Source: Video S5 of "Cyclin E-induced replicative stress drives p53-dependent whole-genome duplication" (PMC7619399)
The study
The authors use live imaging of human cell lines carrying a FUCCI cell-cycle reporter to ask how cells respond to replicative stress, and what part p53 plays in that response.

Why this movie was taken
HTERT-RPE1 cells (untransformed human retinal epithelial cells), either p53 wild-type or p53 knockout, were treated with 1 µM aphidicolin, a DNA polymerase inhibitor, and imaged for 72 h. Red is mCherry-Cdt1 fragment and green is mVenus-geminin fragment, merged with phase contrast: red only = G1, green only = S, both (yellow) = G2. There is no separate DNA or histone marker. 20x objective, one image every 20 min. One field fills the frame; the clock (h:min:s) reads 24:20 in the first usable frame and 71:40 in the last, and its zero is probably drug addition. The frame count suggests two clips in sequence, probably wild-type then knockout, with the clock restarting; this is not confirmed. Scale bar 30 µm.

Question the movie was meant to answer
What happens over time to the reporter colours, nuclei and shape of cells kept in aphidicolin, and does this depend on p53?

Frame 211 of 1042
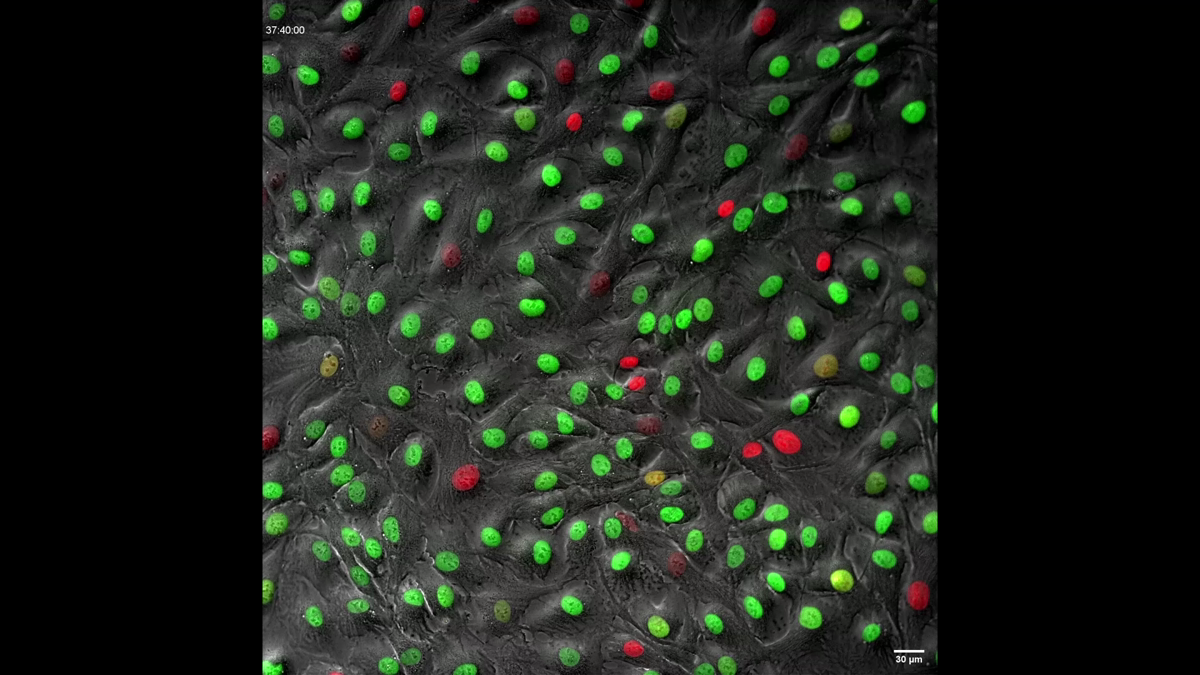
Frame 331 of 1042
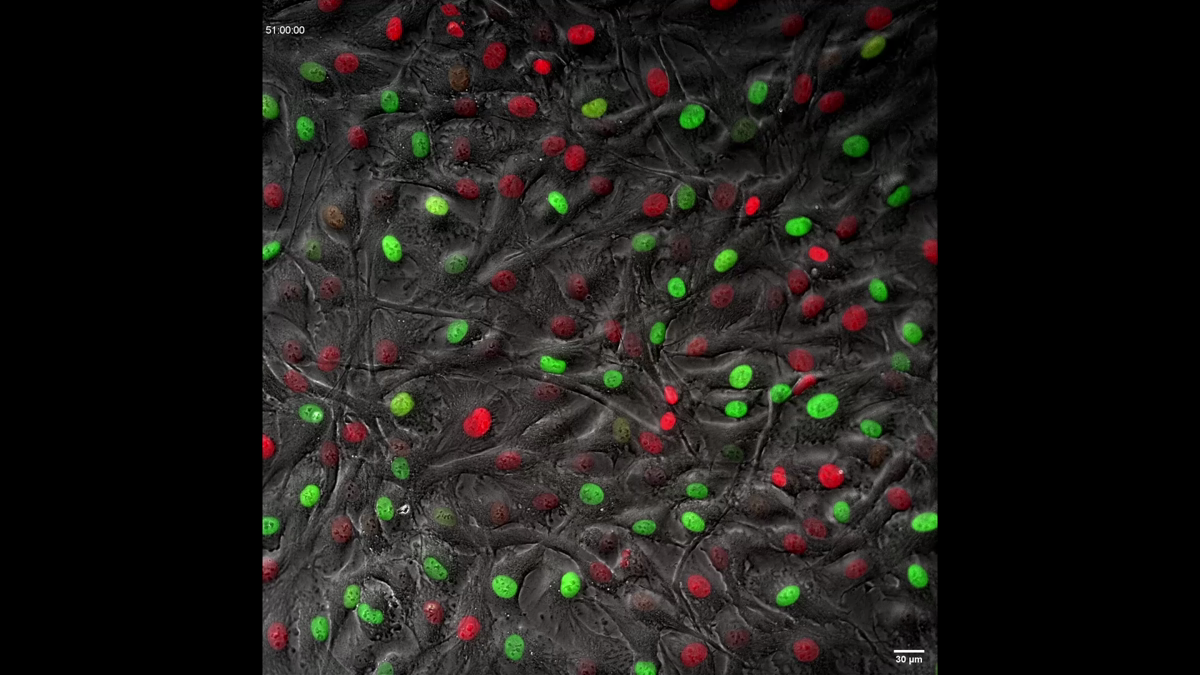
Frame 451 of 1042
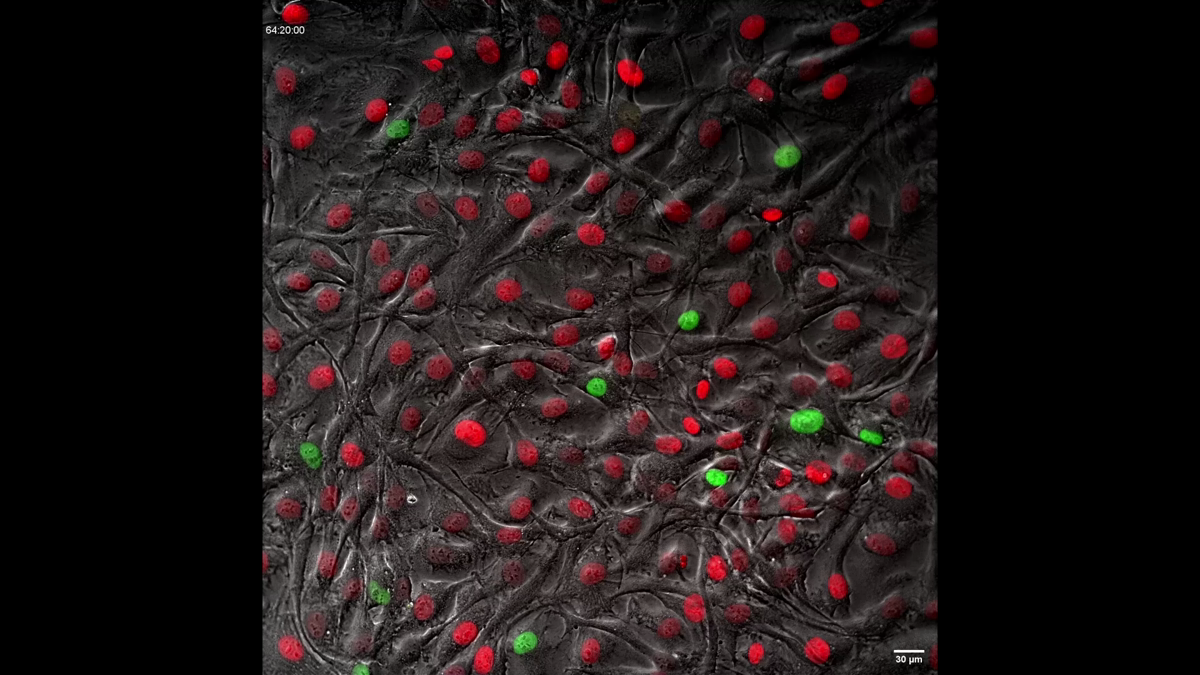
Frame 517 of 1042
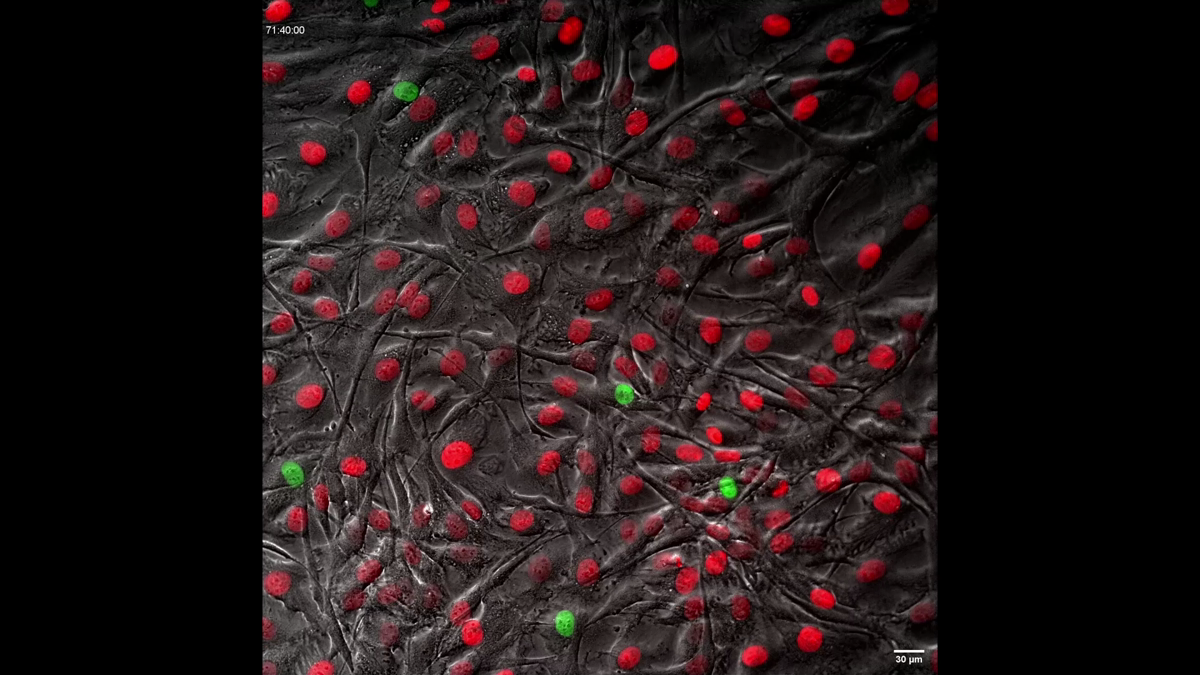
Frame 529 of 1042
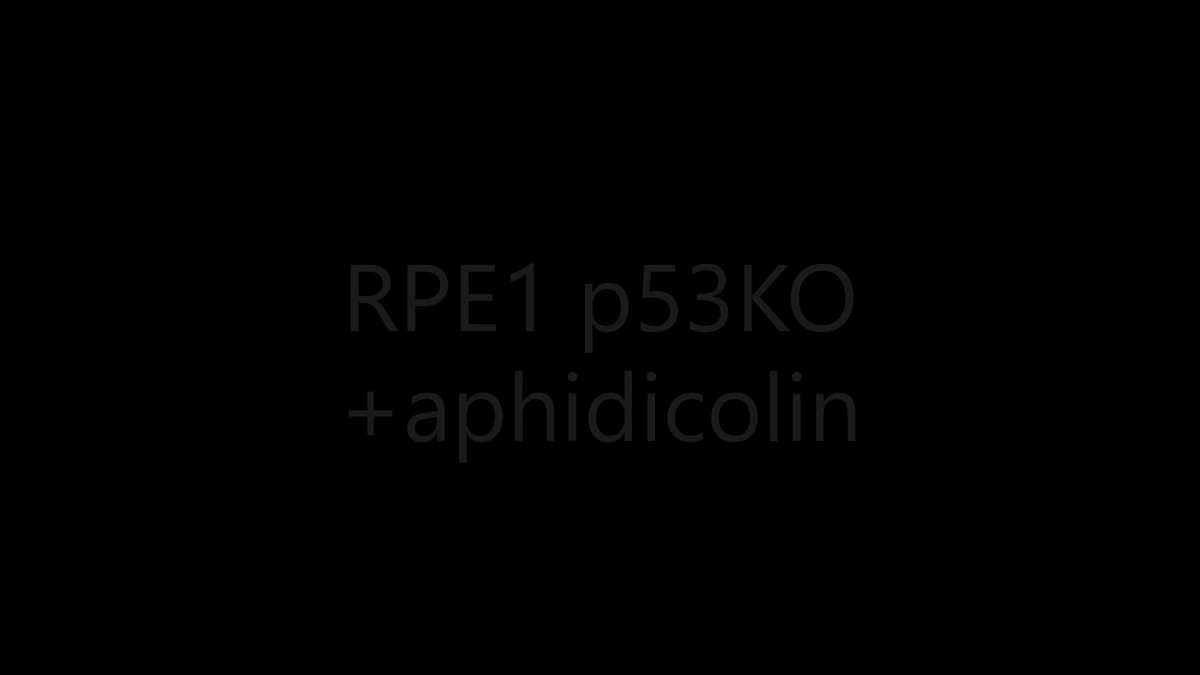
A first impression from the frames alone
P53 status reverses the order of the two reporter switches. Seen: many wild-type nuclei lose geminin first, pass through a dim state with little of either reporter, and only then build up Cdt1. Knockout nuclei regain Cdt1 first and keep geminin until mitotic exit. Known: Cdt1-fragment loss in S phase needs PCNA loaded on DNA, while geminin loss needs APC/C. Inference: in many wild-type cells APC/C may activate while PCNA is still loaded, so they withdraw from inside S phase and not after a completed G2. Low synthesis or slow maturation of the Cdt1 reporter could also make the dim gap, and some wild-type cells do overlap.

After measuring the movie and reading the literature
Reporter order is not reversed by p53
In aphidicolin, most normal cells (66 to 87 of 93 by a strict test) start turning the Cdt1 reporter back on before they lose geminin, the same order as p53-knockout cells, but the red rises so slowly that many nuclei look almost dark when the green disappears.

The tests that would settle the mechanism, live PCNA and a neddylation block, cannot be run on this movie. What can be tested is the order of the two reporters.

The first reader saw wild-type cells in aphidicolin lose geminin, pass through a dim state and only then gain Cdt1, while knockout cells gained Cdt1 first. It inferred that many wild-type cells leave from inside S phase.

The knockout half agrees with the pixels and the paper: nuclei turn yellow and keep geminin until they round. The dim state is real in a minority: 37 of 95 wild-type nuclei had both signals weak for over 2 h.

The order is not reversed in most cells. Before geminin had dropped below 90% of its plateau, red was already up by more than 4 units in 86-87 of 93 nuclei and by more than 8 in 66-72, whatever leak from green I assumed. A looser rule, onset before half-loss, gives 93 of 95 with a median lead of 7.7 h, but fired in 5 of 42 null windows. Once geminin is gone, and leakage with it, red needs a median 8.7 h at its later rate, against 1.3 h elapsed; this holds in 66 of 79 cells even after removing a generous floor of 8 units.

Several results cut the other way. My first rule put red onset after loss in 18 of 95. Only 57 of 95 were clearly red 2 h before. So 6 to 27 of 93 nuclei are unresolved, and a few may truly lose geminin first. In cyclin E cells, 38 of 83 were red before loss, but mitoses are mixed in.

What differs between the two fields is speed: red rises 15.6 units in 4 h in wild type and 44.2 in knockout. At geminin half-loss a typical wild-type nucleus has a third of its final red, so it looks dark. This is one field per line; whether p53 sets the rate is untested.

The Fucci(CA)2 Cdt1 fragment returns when PCNA-coupled destruction ends (established). Its early return favours exit from G2 (inference), as do the paper's 4N, low-cyclin-B cells. U2OS cells agree, 72 of 73, though filmed late. The paper measured G2 in both genotypes and found it longer in knockout; a similar G2 collapse follows DNA damage.

The reversal is mainly a visibility effect. Nothing secure is left as new.

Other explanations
1. Withdrawal from inside S phase with PCNA loaded (about 5% as the main route; 15-20% that it applies to some of the 6-27 unresolved cells). For: dim gap in 37/95, weak red in that minority. Against: Cdt1 leads in most, 4N peak. Needed tests (PCNA, neddylation block) cannot be run here.
2. Geminin bleed-through mimics early red (under 5% for the majority). Strict counts hardly change from coefficient 0 to 0.1; red remains when geminin is gone. Could explain cells rising only 4-8 units.
3. Slow synthesis or maturation of the red reporter makes the gap (about 70% as a contributor; part of the best explanation). For: near-linear rise over >20 h, different rates in the two lines.
4. Display hides weak red over bright green. Likely contributory.
5. Residual CRL4-Cdt2 activity slows WT Cdt1 (about 20%), untested.
6. The slowdown around geminin loss is a bleed artefact (about even odds); uncorrected red dips, corrected red slows, and a coefficient near 0.09 would remove it by my estimate.

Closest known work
PMC7619399 (source, opened): nearest; same cells, G2-to-G1 bypass in WT and longer G2 in KO. Left over: the dim gap and slow Cdt1 rise, not discussed in passages read.
PMC12316910 (passages opened): nearest other paper; RPE1 FUCCI, p21 rises in G2, then slow geminin loss (>4 h) and Cdt1 accumulation after DNA damage or Nutlin. Same collapse from G2; differs in stimulus and in citing the original FUCCI.
PMC10338338 (one passage opened): S/G2 cells can exit to a G0-like state after loss of mitogen signalling; precedent for exit without mitosis, different cause.
PMC5647392 (opened, no search match; abstract only): cell cycle exit after DNA damage.
PMC8155957, PMC6312923 (not opened, abstracts): PCNA-dependent Cdt1 destruction by CRL4-Cdt2.
Left as new: nothing secure.

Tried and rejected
First segmentation run gave no output, rewritten in a check. The +8 uncorrected onset rule put 18/95 after loss; a lower, corrected threshold left 2, but the strict test shows the count depends on threshold, so 93/95 is now an upper figure. Geminin-loss alignment failed for KO (4 usable); genotypes compared from red onset. Video S3 gave no usable bypass set. The slowdown in red is not claimed because it depends on the bleed coefficient.

